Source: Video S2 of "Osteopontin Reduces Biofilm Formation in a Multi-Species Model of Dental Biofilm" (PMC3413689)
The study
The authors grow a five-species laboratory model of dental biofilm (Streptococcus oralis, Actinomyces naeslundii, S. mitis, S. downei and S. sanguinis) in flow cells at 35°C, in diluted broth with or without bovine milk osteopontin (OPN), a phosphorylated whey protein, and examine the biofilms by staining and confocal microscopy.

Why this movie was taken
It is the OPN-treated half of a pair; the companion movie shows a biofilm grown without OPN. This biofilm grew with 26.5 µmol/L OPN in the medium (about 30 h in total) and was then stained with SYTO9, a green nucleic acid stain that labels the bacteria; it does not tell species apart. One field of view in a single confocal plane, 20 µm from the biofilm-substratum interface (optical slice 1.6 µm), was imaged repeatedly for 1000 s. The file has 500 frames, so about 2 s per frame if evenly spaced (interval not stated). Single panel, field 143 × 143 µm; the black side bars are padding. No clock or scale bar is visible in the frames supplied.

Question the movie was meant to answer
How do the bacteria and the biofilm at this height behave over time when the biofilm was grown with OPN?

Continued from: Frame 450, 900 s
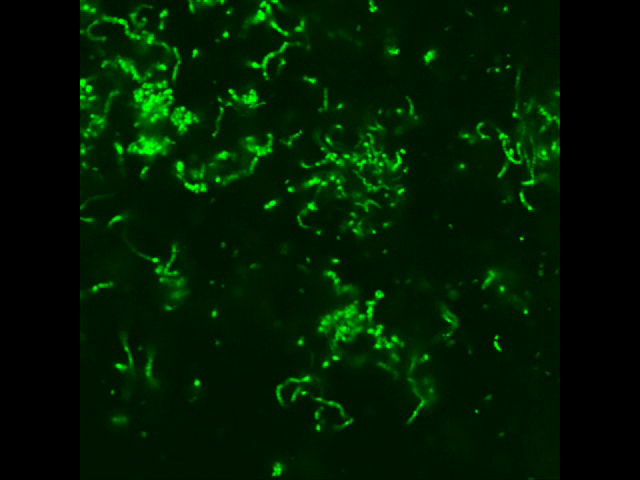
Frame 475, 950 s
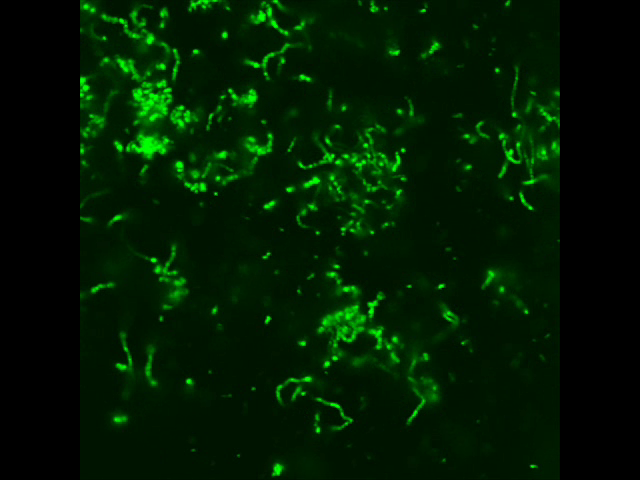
The biofilm's clusters stay anchored while slender strands beside them swing in two steps, by 908 s and by 926 s, followed by a probable repeated scan. The strand hanging from the small upper-central cluster shifts toward it, then lies slanted and beaded near its original place. Since its cluster barely changes, the strand is probably flexing on a tether, although its attachment is not fully resolved.

At lower left the two chains sharpen as the upper part of the left arc fades, while the hooked chain below the tangle stays and the long bent chain has not yet regained its lower arm. This is the combination seen at 301 s, so it fits the start of another shared shift in height or focus, with chains at different heights reached in turn, rather than separate bending.

The bright short chain that appeared by 884 s is gone by 908 s, so it was probably loose or only briefly in plane. Other pairs appear in the gap beneath the tangle, while the bright cell below the left arc persists. No large cluster detaches.

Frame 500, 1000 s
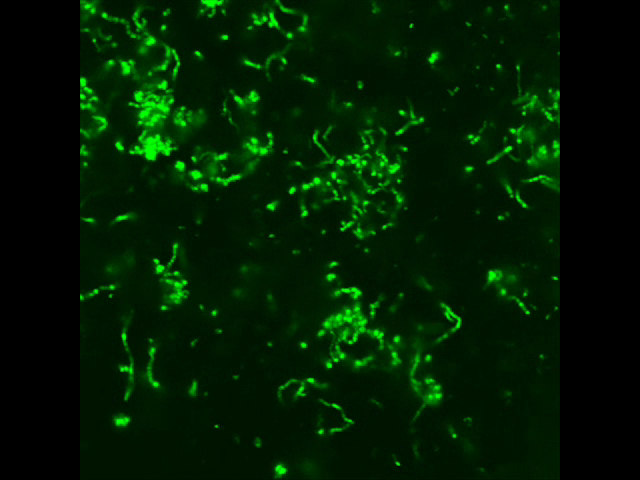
The biofilm ends the recording with its clusters still anchored, as chains shift in two steps, by 958 s and by 984 s, before a probable repeated scan to the end. The long bent chain regains its lower arm, the lower-left chains lengthen in plane, the left arc's last trace fades and the hooked chain below the tangle is lost. This combination also appeared by 375 and 675 s, so it recurs about every 300 s. Such regularity suggests a slow rise and fall or tilt of the specimen, or focus drift, rather than independent bending.

Other changes need local flexing: the far-right chains rearrange, and a beaded strand by the upper-left clusters gives way to a thin, wavy one. A scatter of cells appears beneath the tangle by 958 s and is largely replaced by 984 s.

Overall, this plane holds anchored clusters, loosely tethered chains and an exchanging small-cell fraction, with no large-cluster detachment seen. Weakened cohesion by OPN would fit, but only the control can attribute it.

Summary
Oral bacteria build this biofilm by binding to one another and to hidden partners, and at 20 µm their hold is uneven. From 0 to 1000 s, dense clusters and the core of the central tangle stay within about 1–2 µm of where they began, so they are probably anchored below or beside this plane. Small isolated cells and pairs exchange almost completely: between successive scans, 24 to 50 s apart, fewer than one in ten has a match in place, against about seven in ten of the clustered cells. A few isolated cells persist, including one below the left arc, and are probably tethered. Slender chains, probably streptococci or *Actinomyces*, come and go in the 1.6 µm slice for two reasons. Many do so together, in a cycle of about 325 s that includes the left arc, the long bent chain, the lower-left chains and the far-right hook; this is probably a slow up-and-down shift or tilt of the specimen, or of focus. Others swing on their own, such as the beaded chain that arches up at 150 s, the short chain displaced at 427 s and the strand hanging at upper center from 852 s. Apparent pauses are repeated scans, so speeds and paths are unknown. No large cluster was seen breaking away.

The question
Largely, for this plane. With OPN, bacteria at this height form an open community of persistent clusters, poorly restrained chains and an exchanging fraction of small cells. The isolated cells turn over between scans in which clusters stay put, so a height shift alone cannot explain their exchange. The companion biofilm grown without OPN is a dense, nearly closed layer at the same height, and its pattern barely changes from one scan to the next (small-area correlation about 0.99, against a median of 0.84 here), although it drifts slowly and dims. The contrast fits weaker cohesion with OPN, as does OPN's lowering of adhesion to surfaces in other work (PMC5646589). It remains one field of each. The movie does not show whether cells move by thermal jostling or flow, and cells leaving one plane may not have left the biofilm, so net loss is not shown.

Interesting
1. A compact cell group at upper right wanders up to about 8 µm from its start, 0.4–4 µm per step, yet stays in the plane for 1000 s while the large clusters hardly move. It could hang on a flexible chain or matrix strand. Fairly sure it is one group; the tether is a guess. Test: fast z-stacks with matrix labelling, flow on and off.

2. The long bent chain loses its lower arm from the plane at 150 s and regains it by 375 s with its bend almost in place, and the left arc returns in full at 601 s but only faintly at 876 s. Chains may hinge at a few attachment points and slowly sink or bend. Moderately sure of local motion, unsure of the cause. Test: repeated z-stacks following single chains.

3. The plane's SYTO9 signal rises and falls by about 4% either side of its mean with a period near 325 s, as the whole field sways about 0.3 µm each way and the same chains enter and leave together. Flow pulses, heater cycling or focus drift could do this. Confident of the cycle, not of its cause; the control shows no comparable cycle. Test: track the interface in reflection mode while logging temperature and flow.

